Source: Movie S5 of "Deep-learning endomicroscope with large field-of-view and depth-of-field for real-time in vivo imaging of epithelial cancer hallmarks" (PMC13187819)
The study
The authors build a pen-sized contact microscope that combines a phase mask with neural-network image reconstruction, and test it on targets, animal and human tissue, the mouths of healthy volunteers and excised cervical specimens.

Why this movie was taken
It shows a scan of a freshly excised human cervical specimen (LEEP or cold knife cone, from a patient treated for dysplasia; captioned as having precancerous lesions). The surface was stained with 0.01% proflavine. One greyscale panel alternates, about every second, between blue-light fluorescence (proflavine, cell nuclei) and green-light reflectance (no label; haemoglobin absorbs, so blood vessels look dark). The probe is hand-held, kept still about 2 s per site, then moved about 2 mm; motion blur occurs between sites. Frames are network-reconstructed. Acquisition is about 15 frames per second; no clock is printed and playback speed is not stated. Field about 5.2 × 3.9 mm; scale bar 500 µm. Unsure: the main text cites the cervix movie as S4, and whether this is the specimen in the figures is not stated.

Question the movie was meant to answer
What nuclear and vascular features can be seen across the specimen surface, and do they differ between sites?

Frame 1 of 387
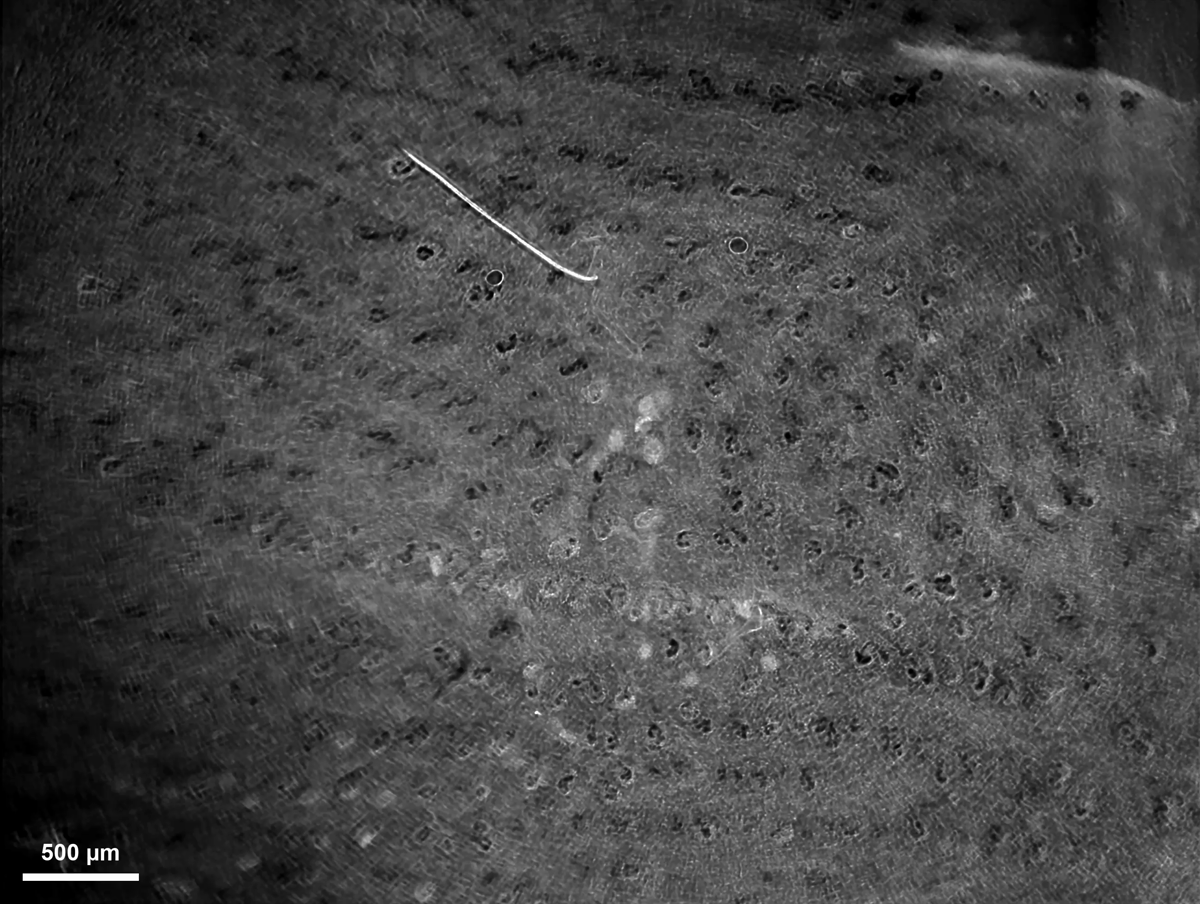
This is the surface of a freshly excised cervix, probably covered here by stratified squamous epithelium resting on vascular stroma. Normally, basal cells divide, then flatten and mature as they move upward and are shed, while stromal papillae carry capillary loops that nourish the avascular epithelium. In dysplasia, immature cells with large, crowded nuclei persist toward the surface, and the vessels can become coarser or more irregularly spaced. Proflavine binds DNA and so reports nuclei, chiefly superficial ones. Green reflectance reports blood through haemoglobin absorption. The scan asks whether both features vary between sites.

The tissue has no circulation now, but its small vessels apparently still hold blood. Dark dots, commas and hooks, many roughly 50–100 µm across and often about 200 µm apart, fit capillary loops seen nearly end-on, and their rows suggest ordered papillae. The fine bright grain between them is consistent with densely packed nuclei, so this is probably the fluorescence view; haemoglobin also absorbs blue light, which would explain why the loops show here. A few bright round patches of similar size might be papillae drained of blood or clusters of stained cells. The loops resemble a punctation pattern, but papillary loops also occur in benign epithelium, so this frame alone cannot establish dysplasia.

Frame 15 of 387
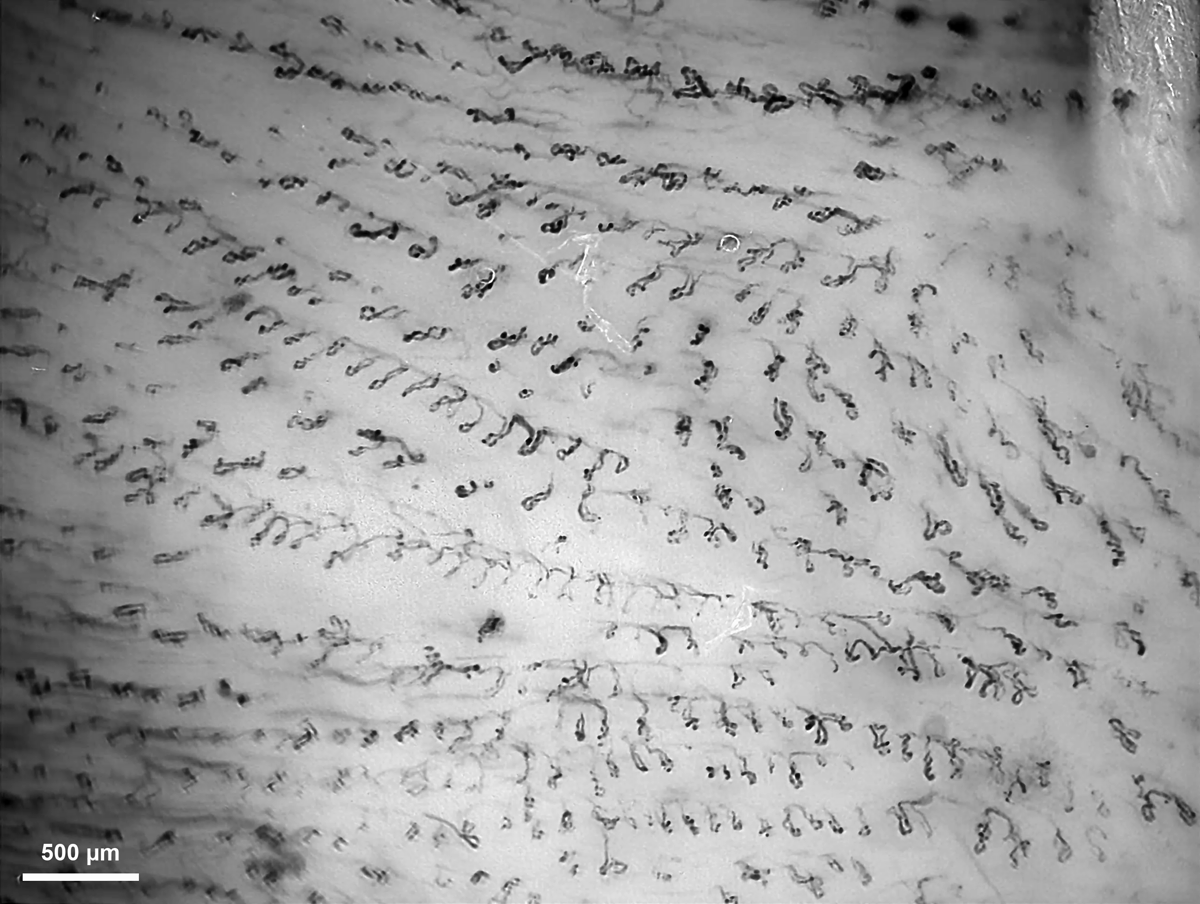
The stromal vessels themselves come into view as the light switches from blue to green. The tissue has not changed: loop positions match before and after. Haemoglobin absorbs green light while the mostly bloodless epithelium scatters it back, so the dark spots resolve into hairpins and hooks. This supports the earlier reading of papillary capillary loops holding trapped blood.

Many loops hang from fine vessels running along the rows, at roughly 100 µm intervals, with rows often 200–400 µm apart, so the single 200 µm spacing I gave was too simple. Such rows probably mark stromal ridges or linked papillae. Loops near a strongly reflecting strip at one side look longer and more tilted, perhaps because the papillae lie obliquely there or are pressed over by the probe. What the strip is cannot be told yet; at least one loop shows within it, so it does not mark the end of the tissue.

Where papillae stained brightly in a row, the loops here are thin and pale, which favours blood-poor papillae. The ordered, fairly fine loops show no obvious mosaic, but vessel pattern alone cannot exclude dysplasia.

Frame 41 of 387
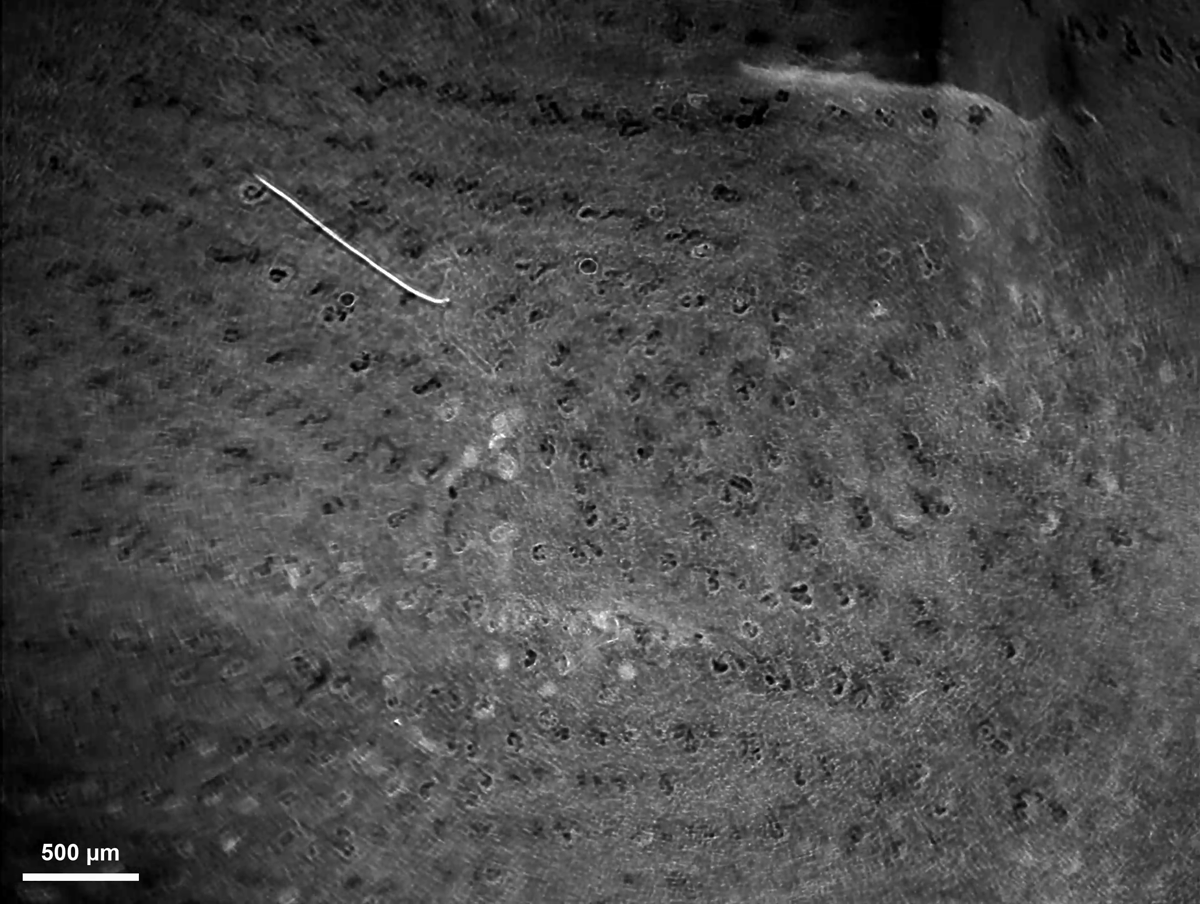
The epithelium slides about 0.6 mm under the probe during this stretch, first seen in green light and then in the proflavine view, and the blurred loops and nuclei partway through are motion, not a change in the tissue. Once it settles, the same capillary loops return in the same row order with their blood still in them. In proflavine fluorescence they shrink to dots and short hooks, and most fine feeding vessels vanish. The signal probably comes mainly from the superficial epithelium, so only blood in the loop tips rising close to the surface shadows it. Many tips have bright rims, perhaps stained cells wrapping the papilla, though reconstruction could sharpen these edges.

The bright round patches again lie along the row of thin, pale loops, strengthening the blood-poor-papillae reading. The fine grain, probably nuclei, is clearest centrally and toward the newly exposed side; with contact and focus uneven, I would not call that a real difference in crowding.

The strongly reflecting strip rides with the loops through the slide, so it lies in or on the tissue. It reflects strongly yet fluoresces weakly, and loops resume beyond it, which would fit a fold or slit.

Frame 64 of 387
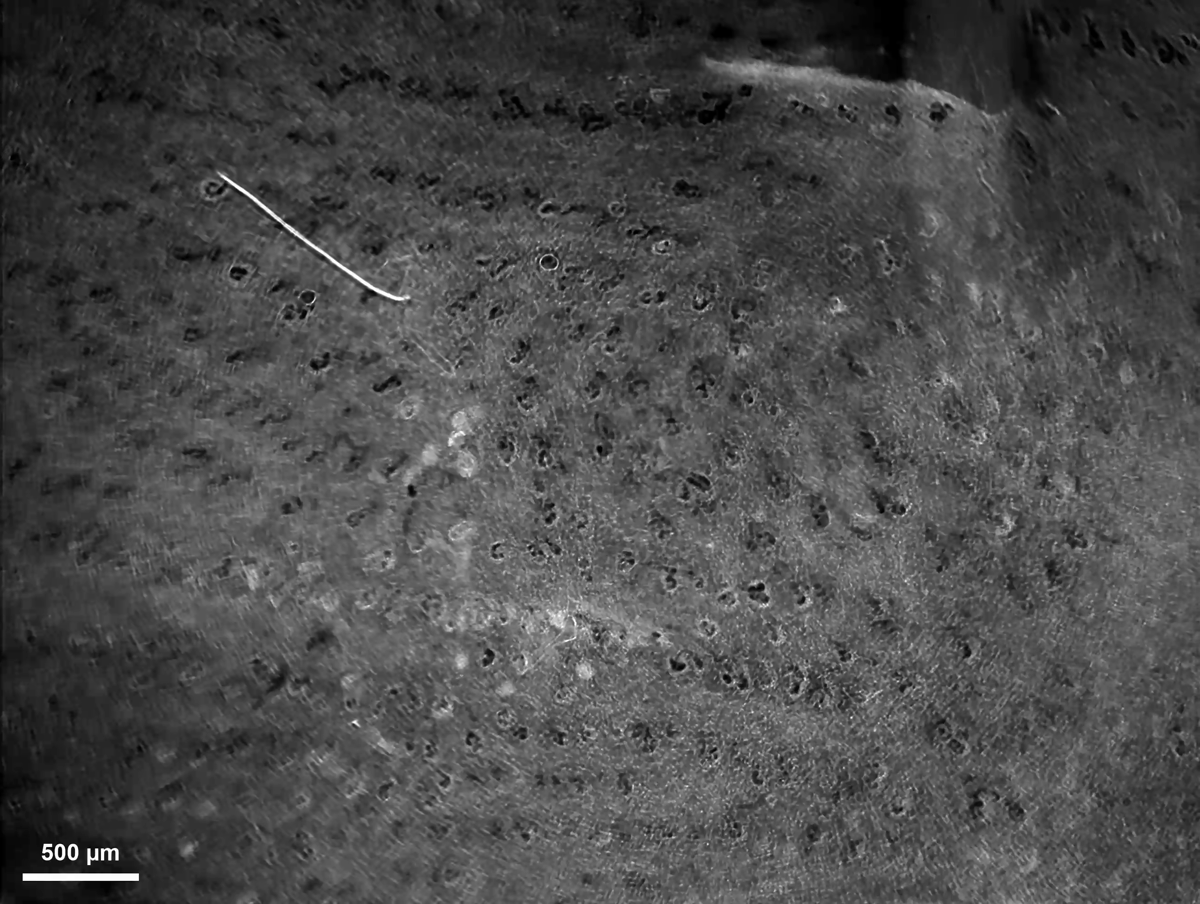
The specimen holds steady through another cycle of green and back to blue. Nearly the whole field, folded strip included, slid together by roughly 150–200 µm, which fits probe drift rather than tissue change. Individual loops keep their shapes and row order, with no clear filling or emptying, so this supports blood trapped in non-circulating capillaries.

A second blood-poor patch lies beside the bright strip. Its vessels look faint and thin in reflectance, and in proflavine fluorescence several papillae there are pale-edged outlines with little dark core. As in the earlier row, papillae with little blood lose their shadow. Local pressure from the uneven surface, or drainage at surgery, may have emptied them, though deeper or out-of-focus vessels would also look faint.

A dark loop persists within the strip's lower part, so vascular tissue continues there; that makes a shallow fold or overlying film likelier than the open slit I suggested. Nuclear grain shows no convincing change.

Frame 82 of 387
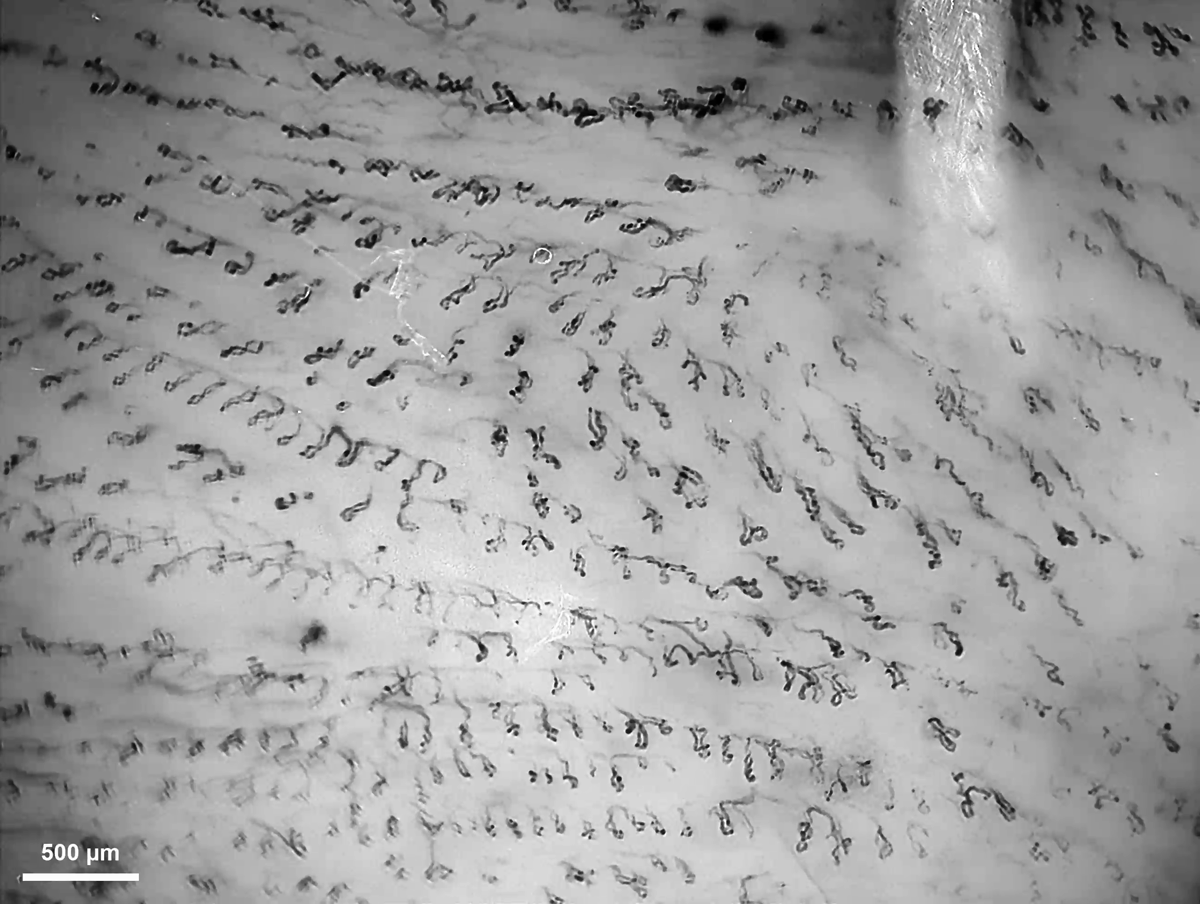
The specimen shows no visible biological change through this next switch from blue to green: loops stay fixed and blood neither fills nor leaves them, as expected in non-circulating tissue. What reflectance adds is papillary direction. Away from the folded strip, many hairpins end in a dark, thick, sharply defined turn and trail back to a faint, thin limb. The proflavine view shows dark spots near many of those turns, which fits tips close to the surface and limbs descending into stroma.

The loops also lean in a regional pattern, often to one side along the long rows but splaying the other way beyond the strip. Neighbouring papillae therefore probably tilt together, through stromal architecture or compression under the probe.

The patch beside the strip again holds thin, broken, partly blurred loops, so its blood-poor look is reproducible, though depth remains an alternative. Calibre and spacing vary by region, but I see no clear mosaic, and this view cannot assess nuclear crowding.

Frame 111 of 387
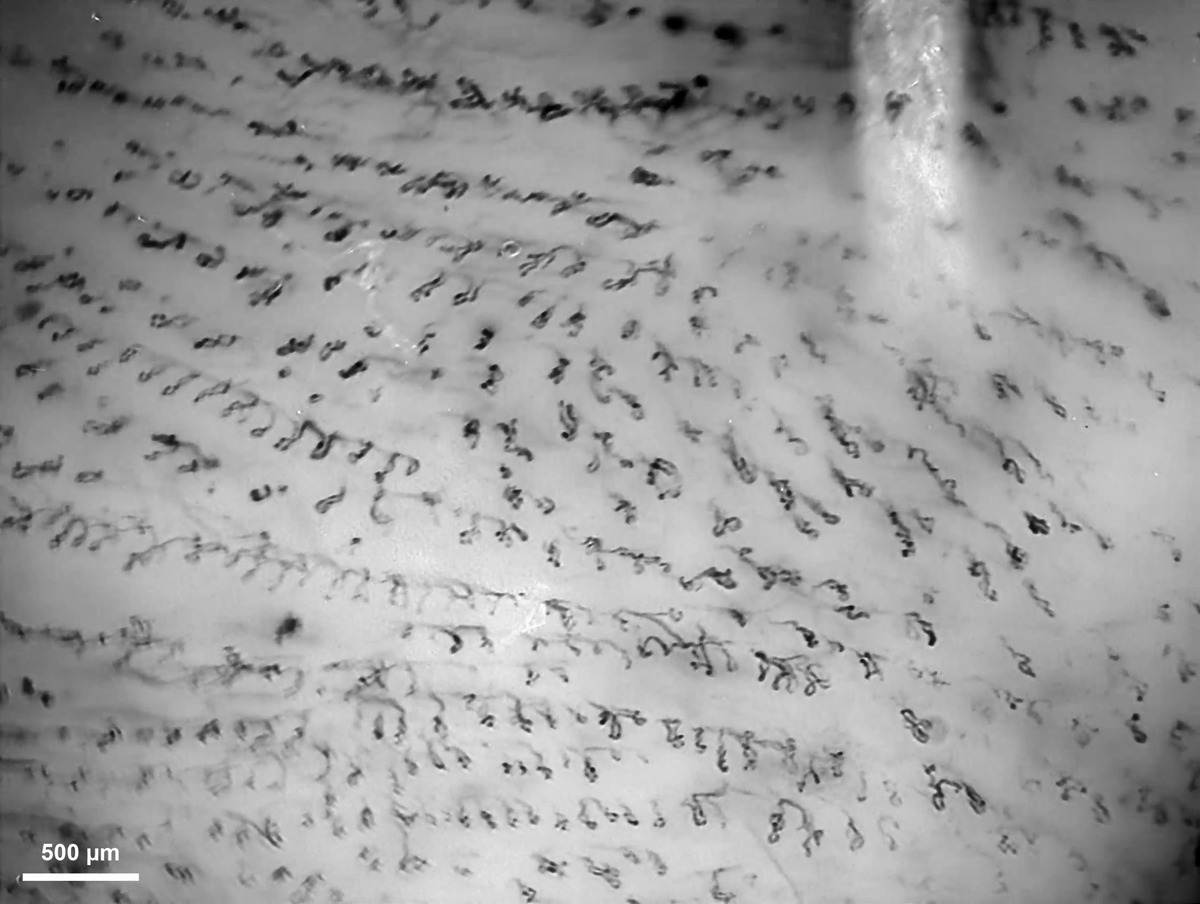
The vascular bed stays essentially unchanged through another blue and green cycle, and the probe then starts to move off this site. The same hairpins reappear in the same rows, with no sign of filling or emptying, so trapped blood remains the best explanation. By the end the loops have slid together by roughly 100–180 µm, slightly more near the strip than at the opposite side, which suggests slight rotation or tissue drag. The sudden thinning of fine feeding vessels is blur from motion or lost contact, not blood draining.

In the proflavine view, small bright points, probably superficial nuclei, fill the epithelium between papillae fairly evenly, with no clear crowded focus. Papillae in the faint patch again show pale rims, though low blood and greater depth remain hard to separate.

The strip's edge shifts slightly against the loop seen through it, so an overlying film or contact gap now looks likelier than the fold I suggested.

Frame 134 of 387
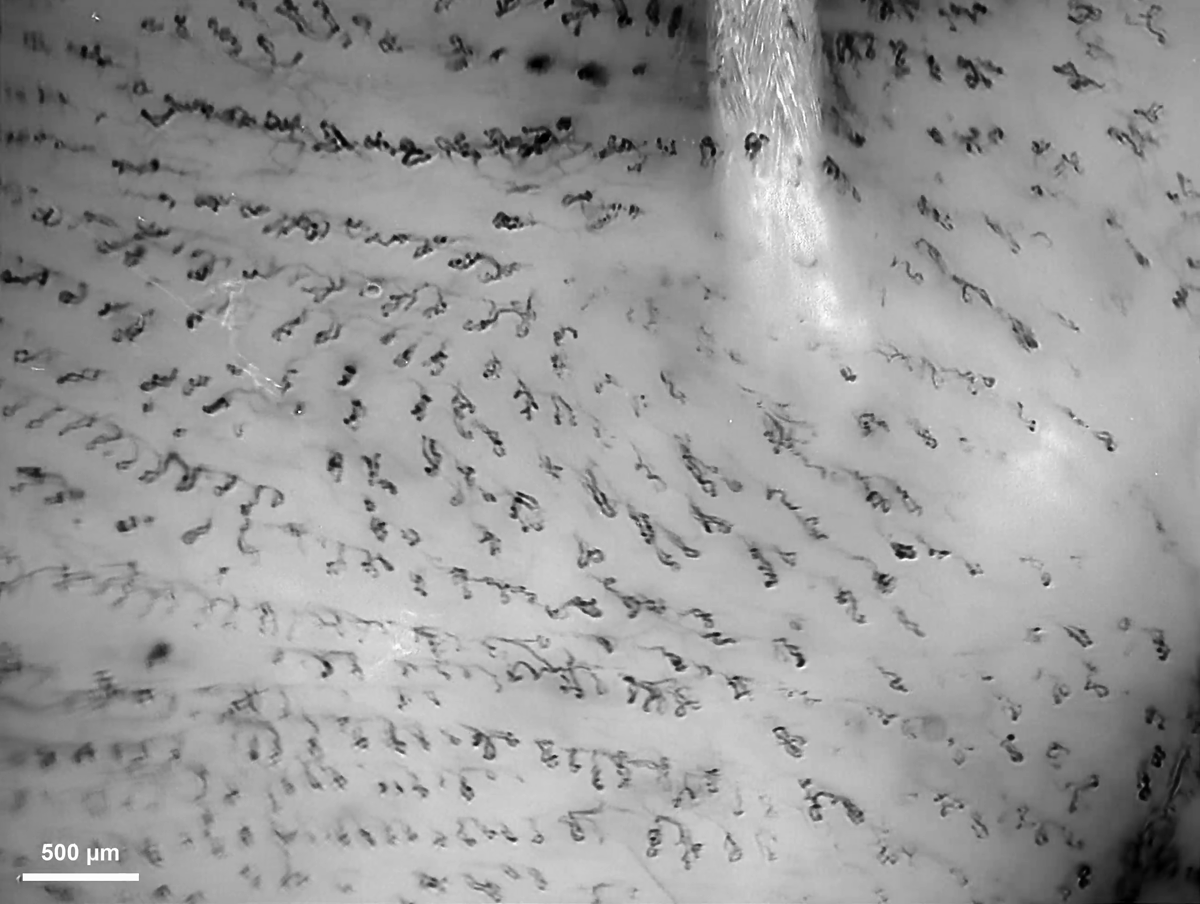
The vascular bed comes back intact after the slip: the probe has moved about 0.6 mm across the tissue and stopped short of a new site. Fine feeding vessels return beside the same hairpins, which confirms that their earlier thinning was blur, not drainage of blood. The soft tissue deforms as it is dragged: the rows of loops end up about 4–5% closer together than before the move and are sheared by a similar amount, probably by friction under the probe face.

Toward the newly exposed side, capillary loops become sparser and less clearly rowed, and in proflavine fluorescence few cast dark spots, while fine grain, probably nuclei, runs fairly evenly over them. Their tips may therefore lie deeper beneath a thicker epithelium, although less blood or a different focus could look similar. Loops continue to the edge of a dark furrow, so vascular papillae line it too. I see no convincing focus of crowded nuclei.

The bright strip now shows fine, fibre-like streaks with a sharp hairpin inside it. A streaked mucus film over intact papillae is plausible, but wrinkled or poorly contacted epithelium remains possible.

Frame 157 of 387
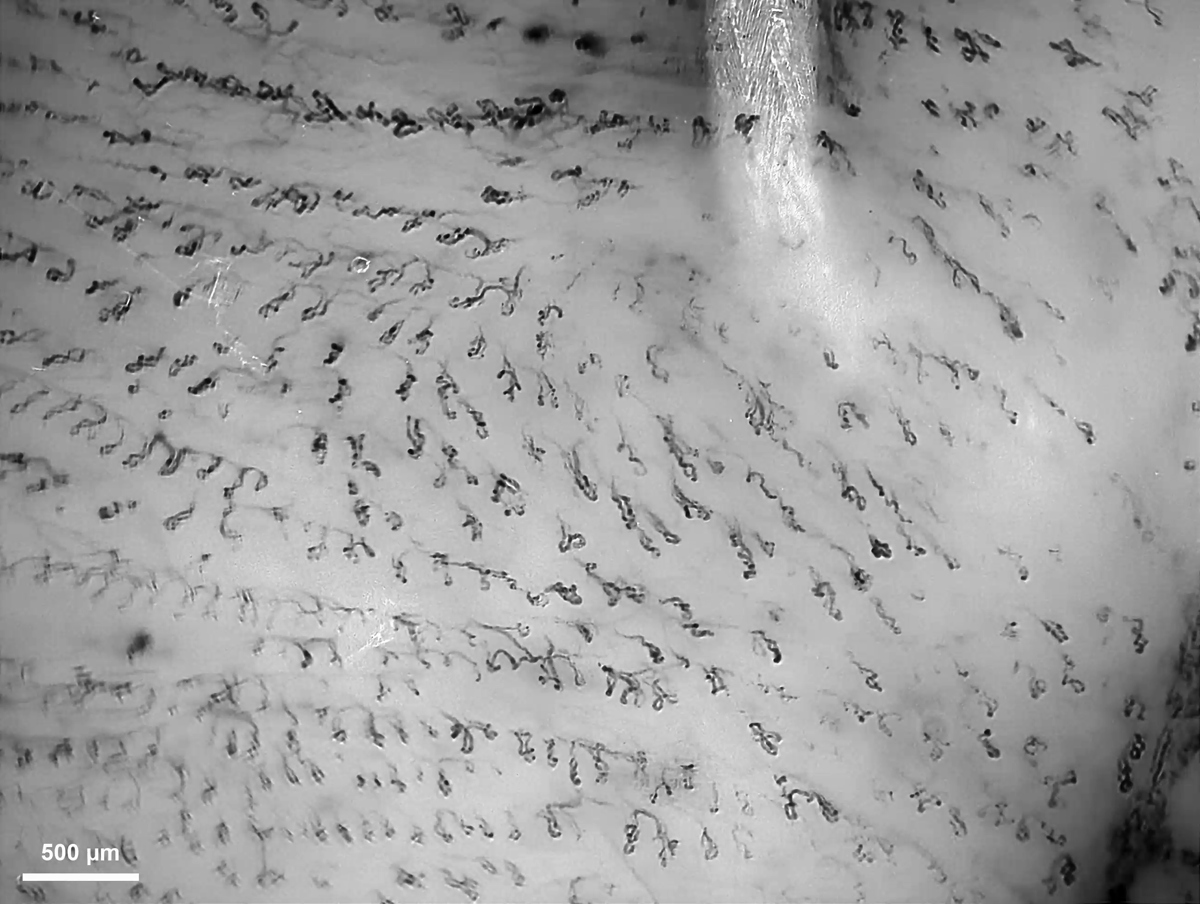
The epithelium and its stroma recoil after the drag, while the vessels hold their blood through a blue cycle and back to green. Loops keep their hairpin shapes and slide only about 100 µm, with slight rotation; the rows that were pressed together spread apart again by about 3%, and most of the shear is gone within about 23 frames, roughly 1.5 s. That is how a soft, elastic tissue would relax under a probe that has stopped, rather than a move to a new site.

The two views now separate depth from focus on the sparse side. Proflavine shows a fairly even carpet of fine points, probably superficial nuclei, where reflectance shows sharp but scattered loops. Both look crisp, so poor focus is a weaker explanation; the loop tips probably lie deeper beneath a thicker epithelium. In the central rows, by contrast, blood-filled tips still make dark, bright-rimmed cores. I see no convincing focus of crowded nuclei.

Stained tissue with a bright edge appears across the furrow, supporting a true cleft in the surface.

During the recoil the strip's outline and its streaks slip by some tens of micrometres against the loop seen through it, the streaks keeping their pattern. Yet the strip has travelled about 1.6 mm with the loops since the first green view. A film or fluid layer clinging to the surface fits both; a gap fixed to the probe does not.

